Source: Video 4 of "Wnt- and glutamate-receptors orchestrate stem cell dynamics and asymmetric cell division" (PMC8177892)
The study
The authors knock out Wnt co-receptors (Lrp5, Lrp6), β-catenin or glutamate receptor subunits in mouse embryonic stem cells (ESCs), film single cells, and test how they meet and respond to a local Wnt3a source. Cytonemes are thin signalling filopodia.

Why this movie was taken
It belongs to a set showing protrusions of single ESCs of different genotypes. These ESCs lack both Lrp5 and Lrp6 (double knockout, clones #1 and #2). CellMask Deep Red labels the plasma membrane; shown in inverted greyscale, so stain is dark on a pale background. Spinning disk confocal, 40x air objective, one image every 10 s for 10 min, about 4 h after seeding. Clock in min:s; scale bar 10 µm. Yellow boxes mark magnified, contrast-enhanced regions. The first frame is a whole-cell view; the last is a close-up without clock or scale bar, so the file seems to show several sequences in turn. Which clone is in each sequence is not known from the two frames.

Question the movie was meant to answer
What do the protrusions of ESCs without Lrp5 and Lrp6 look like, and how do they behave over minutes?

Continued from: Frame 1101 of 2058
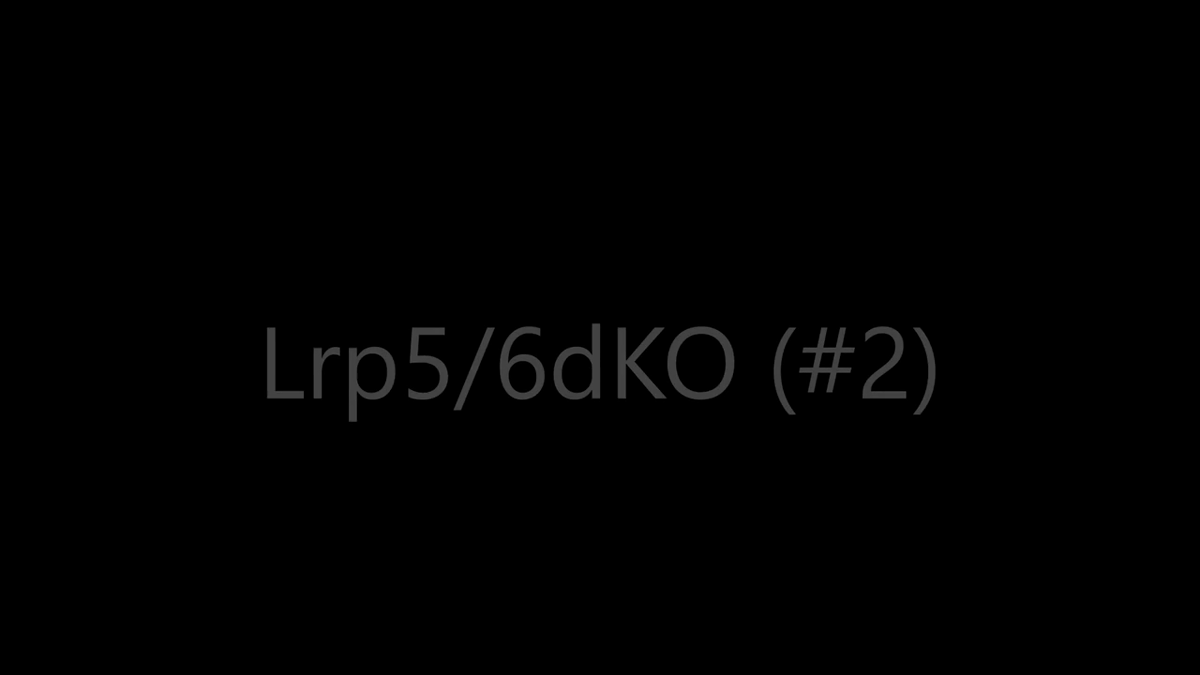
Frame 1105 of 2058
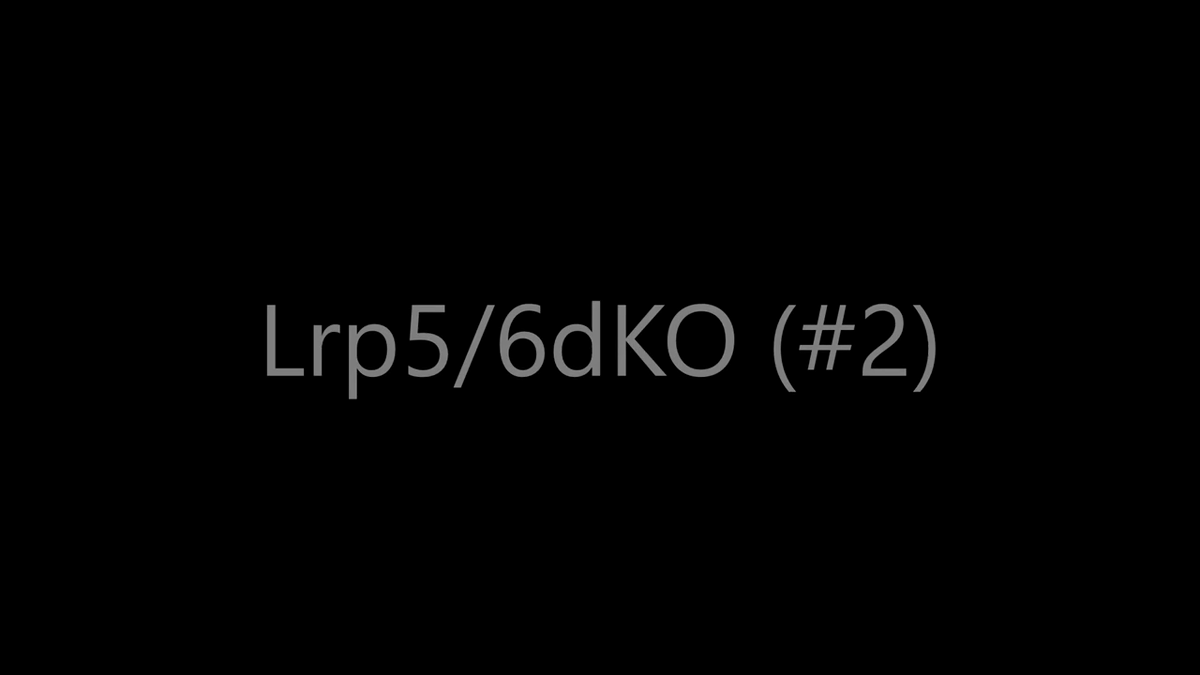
The second Lrp5/6 double-knockout cell has not yet appeared; only the title for its clone is showing, so there is no new evidence about protrusions and no biological time has passed.

One point helps in reading what follows. Lrp5 and Lrp6 overlap in function, which is why both are removed, but their loss should leave Frizzled receptors in place. In other cells, Frizzled can signal through Rho and Rac to actin without Lrp5/6, and integrin adhesion and growth factors also feed into these GTPases. The filopodia and sheets of the first cell could therefore be driven by any of these inputs, or by actin assembly that needs no Wnt at all. A membrane stain cannot separate these possibilities, so active protrusions in the second cell would show only that the co-receptors are dispensable for making them, not that Wnt sensing is intact.

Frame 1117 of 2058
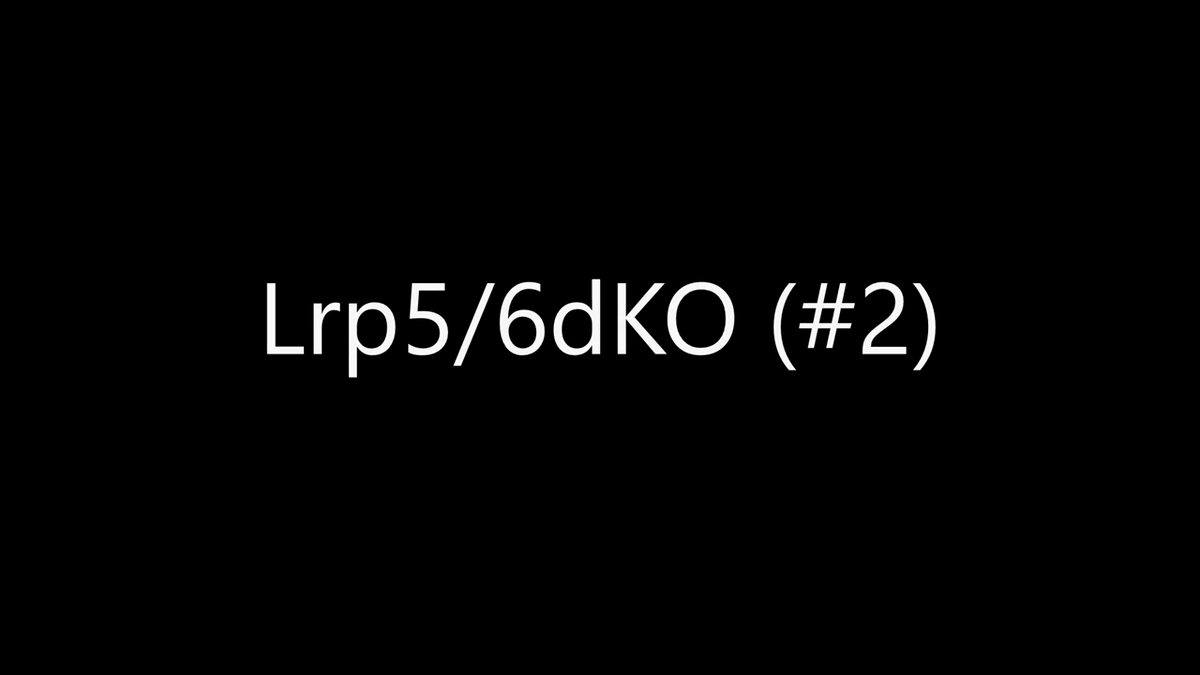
The second Lrp5/6 double-knockout cell is still not in view; only the title naming clone #2 is shown, so this interval adds no evidence about protrusions and no biological time can be counted.

The first cell leaves a limit worth carrying forward. Its filopodia and sheets turned over within minutes, but no wild-type cell has appeared in this film, so it cannot be said whether its protrusions were fewer, shorter or shorter-lived than normal. The clone #2 cell can show whether that behaviour recurs in an independent line, but a subtle effect of losing the co-receptors would need many cells of both genotypes. Nor can this film test what a protrusion does on meeting Wnt3a, the step at which Lrp5/6 would be expected to matter most, unless a Wnt source is present.

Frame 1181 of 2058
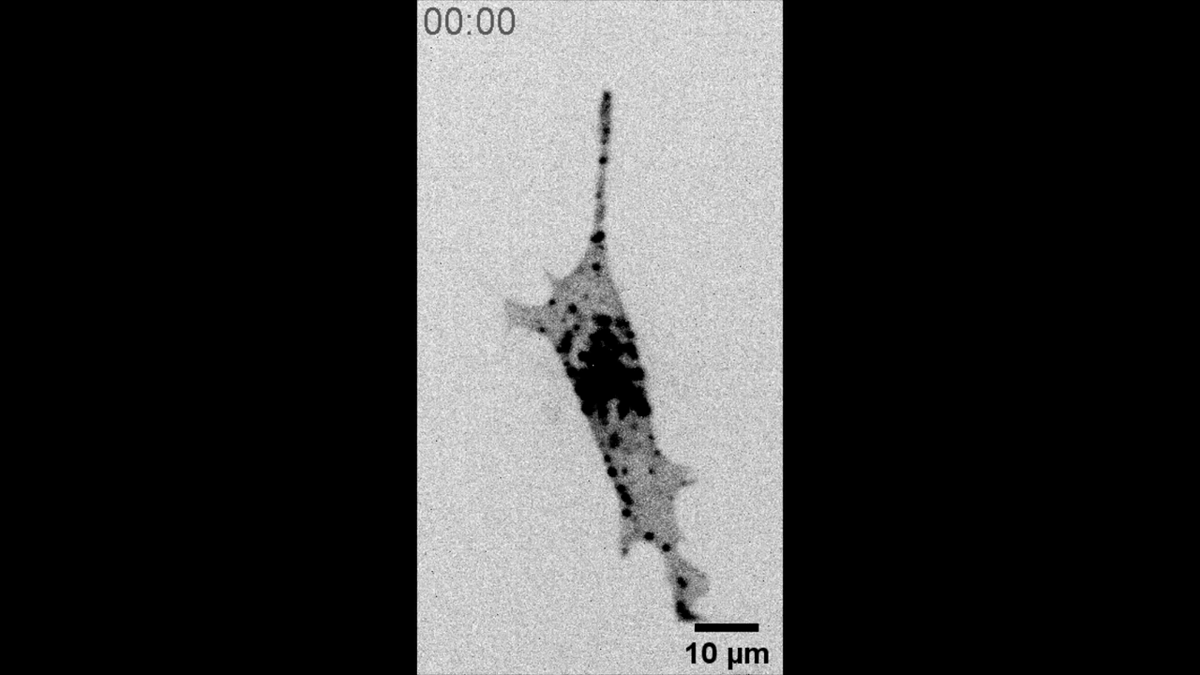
A clone #2 cell, also without Lrp5/6, is now in view, and it too is alone, stretched and rich in protrusions. The presence of protrusions is therefore not peculiar to the first cell's line; whether they turn over as fast cannot be told from this starting moment. The cell spans over 80 µm, with inward-curving edges between pointed corners, again fitting contractile pulling between adhesions.

From one end runs a nearly straight process just over 20 µm long. It is about 1 µm wide, densely stained toward its tip and beaded with puncta, so it is probably not a single fine filopodium but a slender arm roomy enough for vesicles, or a tail left by a withdrawing body. A flank nearby bears a flared, pale protrusion and a small spike. The other end narrows to a neck, then widens into a thin fan beside a dense tip, perhaps an anchored foot. Puncta around the dense central mass and along one edge are probably endosomes.

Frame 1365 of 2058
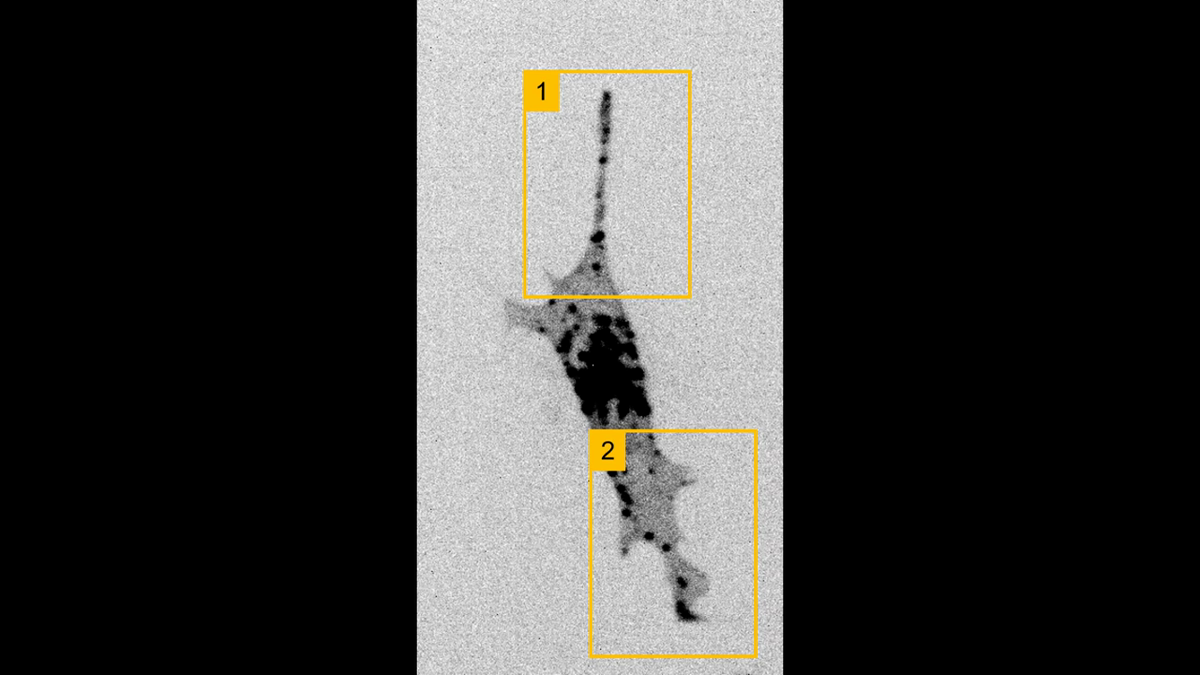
The clone #2 cell also remodels its edge within minutes while its body and main anchors stay put, so rapid protrusion turnover without Lrp5/6 recurs in a second line. The thin fan at the narrow end sends out a long, hair-fine filopodium by 01:50, shrinks to short processes by 03:20, and is a slim, puncta-filled tail from 05:10. The spike on the nearby flank thins to a filopodium and is barely visible after about 04:00. The cell becomes smoother and more spindle-shaped, probably because contraction outweighs actin assembly there, while the flared corner near the arm narrows and still issues fine filopodia.

The long, straight process persists at nearly constant length for all ten minutes. Puncta shift along it and gather at its tip. Side protrusions appear along its shaft at about 05:00, again as a larger sheet from 08:20 to 09:10, and on the opposite side, further out, in the last half minute. This favours a living, anchored arm with vesicle traffic and local actin assembly over a passive tail. The dense central mass shrinks by roughly a fifth and the separate puncta become larger, while their number stays near 20 and the total densely stained area hardly changes; endosomes may be separating from the mass or fusing. The present view returns to the starting moment.

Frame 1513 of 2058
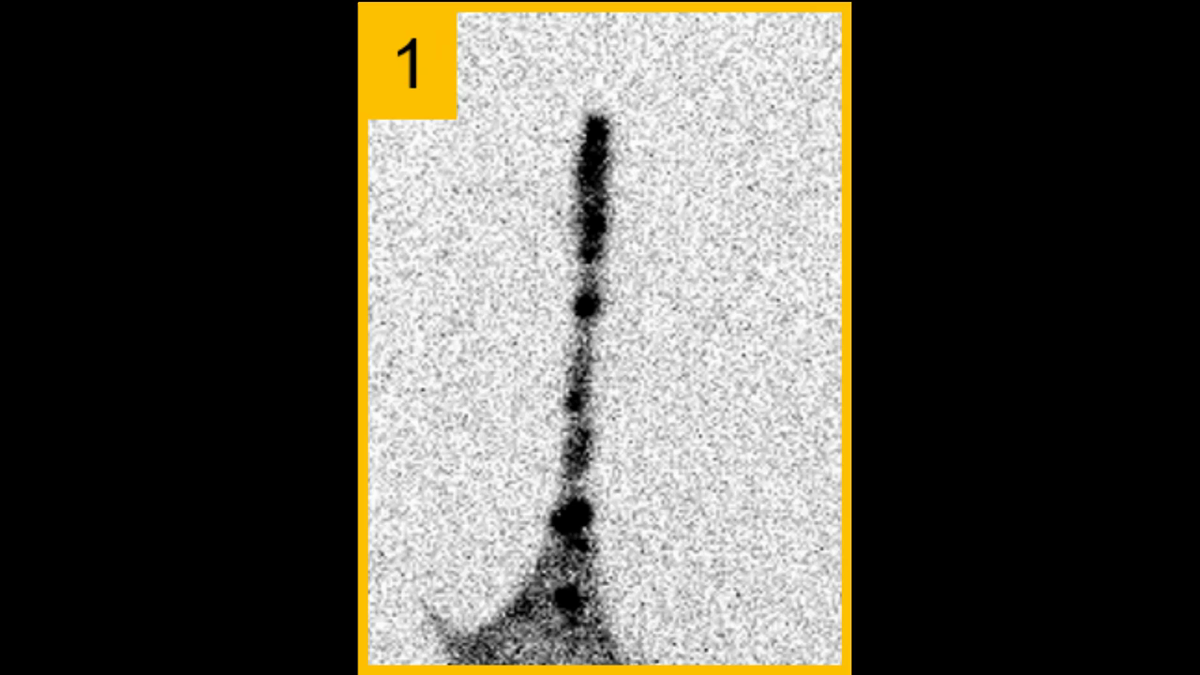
No time passes for the clone #2 cell: its starting moment is enlarged at the long, straight arm, which proves to be built differently from the first cell's tapering process. That one thinned and faded outward, whereas this arm is thickest and most densely stained over its outer third and narrowest in the middle. A single actin bundle tapering toward its tip would not give this profile. Membrane and vesicles have probably accumulated in the outer part, perhaps delivered along microtubules, though a stretched membrane tube can also bead under tension.

The blunt tip carries no visible filopodia or fan, so the arm is not obviously exploring and may be anchored there. Its straight course and the cell corner drawn into a cone at its base fit tension. A large punctum, about as wide as the arm, sits at that junction, probably an endosome or cluster; its direction of travel cannot be read from one moment. A fine spike on the adjoining flank shows actin protrusion nearby.

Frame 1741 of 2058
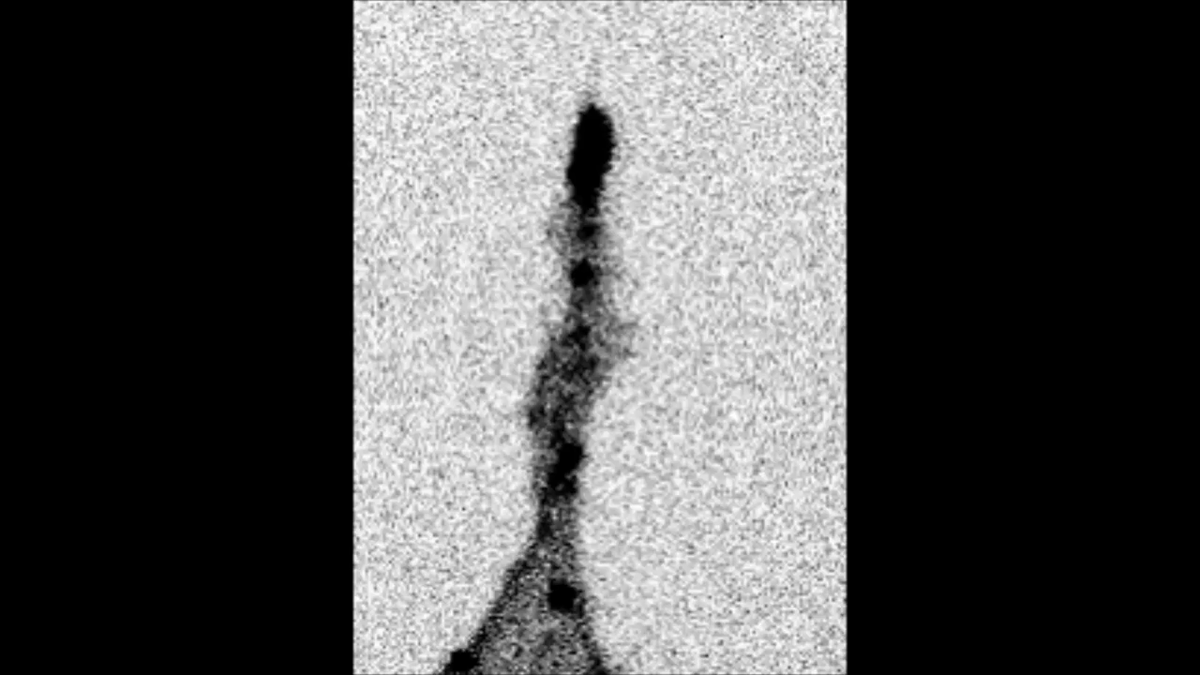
The clone #2 cell keeps its long arm at almost constant length while remodelling the shaft, so this is a living extension able to protrude along its sides, not a passive tail. A small veil first appears beside the mid-shaft at about 02:10 and shifts some 5 µm toward the body by 03:40. A pale triangular sheet on the opposite flank then does the same within about 40 s around 05:00, and a smaller fringe follows nearer the tip. From about 08:10 to 09:10 the cell makes the largest burst so far, a broad sheet on the lower half of the shaft that reaches 4–5 µm sideways, with a smaller one opposite. It then collapses into a widened, kinked shaft with thin fringes on both sides. Local branched-actin bursts probably drive this. In young neurons, actin waves widen neurite shafts in a similar way but travel almost only toward the tip at 2–3 µm/min (PMC4805541); patches here also move toward the body, so they look more like separate bursts.

Dense stain in the outer third condenses into a club-like tip that barely moves, consistent with anchorage and membrane accumulation. Puncta gather at the base, disperse into the cone, and a dense cluster later lies in the lower shaft, suggesting vesicle exchange with the body. The flank spike is lost early.

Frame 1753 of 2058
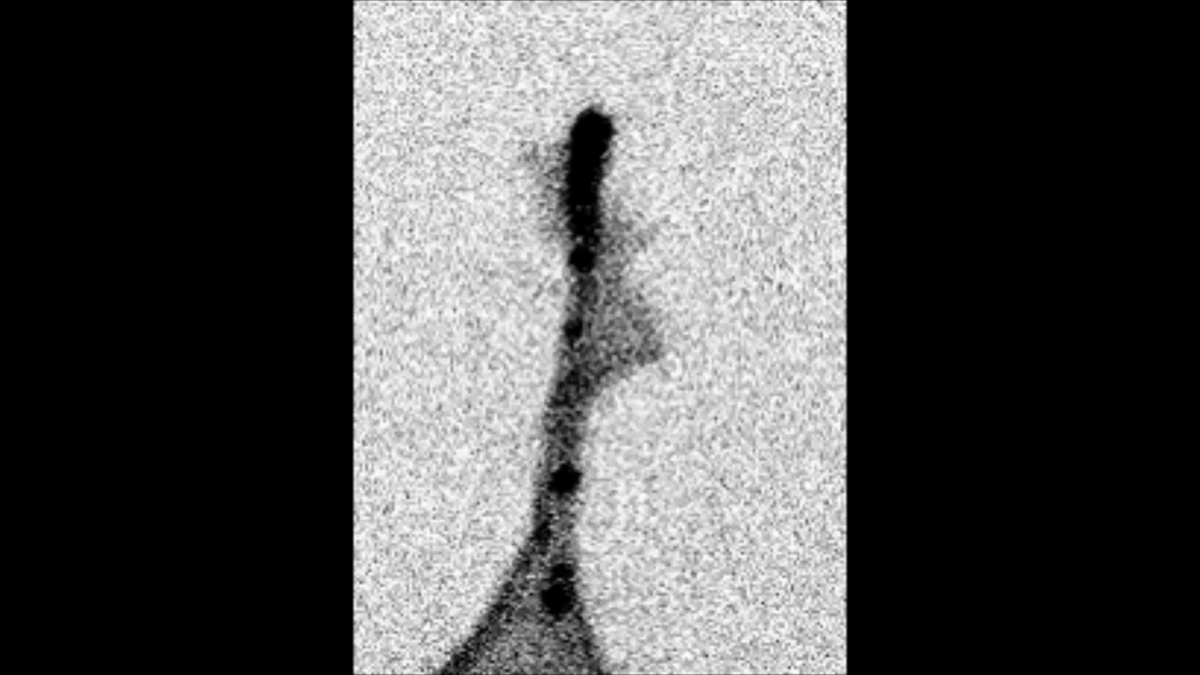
The clone #2 cell shifts protrusion tipward along its arm within about 40 s, from the lower shaft to the middle and outer third, so this Lrp5/6-deficient extension is still active as the sequence nears its end. The fringe on one flank of the widened mid-shaft sharpens into a small spike and is then lost, leaving that stretch slim and smooth. The opposite fringe spreads along the shaft, then abruptly pushes out a pale triangular sheet near the middle, about 4 µm wide and with an inward-curved lower edge, and smaller veils appear on both sides of the club.

Branched actin probably drives the sheet, while tension along its lower margin would explain the curve. The shift is tipward overall, but the patches look more like separate bursts than one travelling wave. The club tip stays put, which again fits anchorage, while dense stain extends back along the outer shaft. The lower shaft cluster rounds up and a second punctum joins the one at the base, consistent with continuing vesicle traffic.

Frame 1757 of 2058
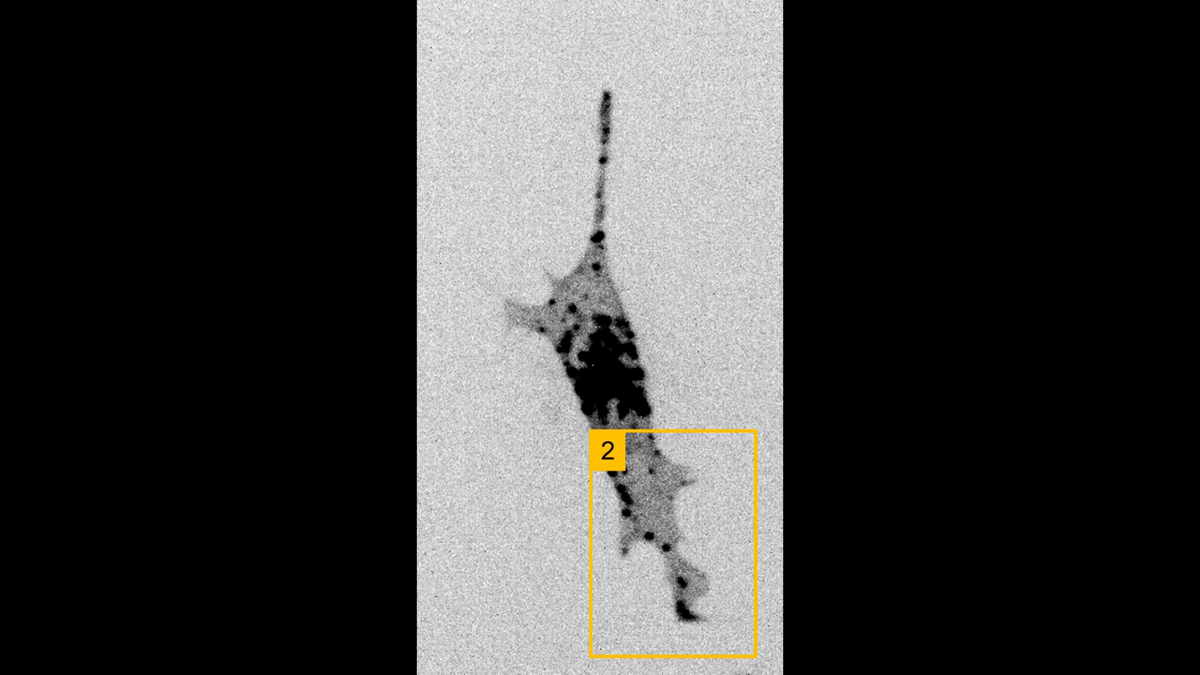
The clone #2 cell is back at its starting moment, so what differs from the arm's last view is a reset, not retraction. The comparison still helps: the arm begins slim and without side sheets, so its late triangular sheet and veils were built during the ten minutes.

Attention now moves to the narrower end, where the cell seems to be drawing in between several attachments. The thin lower body, pale beyond the dense central mass, has a pointed spur on one flank and a flared corner with a fine spike on the other. It then pinches into a neck leading to the fan and dense foot, from which a short process points sideways. The curved edges between these points fit tension between adhesions, with actin-driven protrusion probably continuing at the corners. Puncta line one edge and continue through the neck, perhaps endosomes on a shared microtubule track, though one image cannot show transport. Whether this end is advancing or withdrawing is also still open.

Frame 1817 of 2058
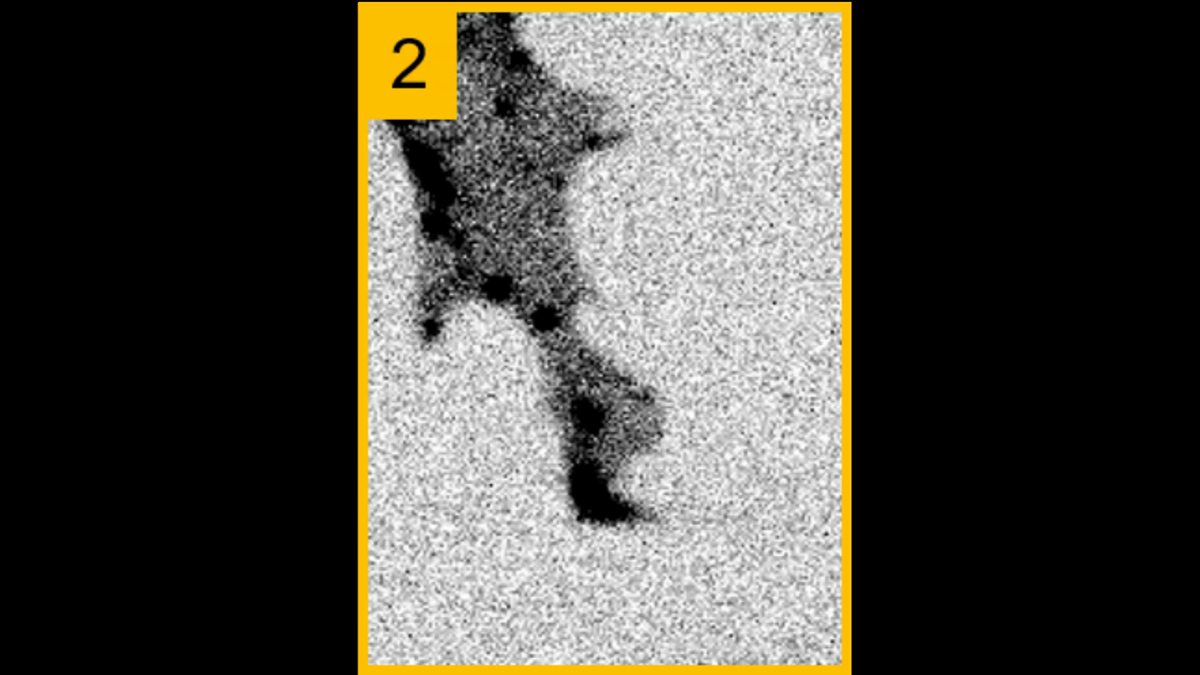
No time passes for the clone #2 cell: its starting moment is enlarged at the narrow end, where the cell combines anchoring and exploring structures within a few micrometres. The dense foot bends sideways and tapers into a short process. Beside it the fan is pale and evenly stained, as expected of a thin sheet, with a slightly denser upper margin that may be an actin-rich rib or a fold.

Between the spur and the neck, the edge forms a smooth inward arc, which fits contractile tension between two attached points. The opposite corner carries a denser spike beneath a fainter, broader projection, so filopodium-like and sheet-like protrusions probably coexist there too.

The dense foot recalls the club on the long arm, so membrane or vesicles may accumulate at both ends. Puncta sit at the spur tip, neck and fan base, while those along the edge partly merge into an elongated body, perhaps clustered endosomes, a tubule or folded membrane; contrast enhancement could also blend them.

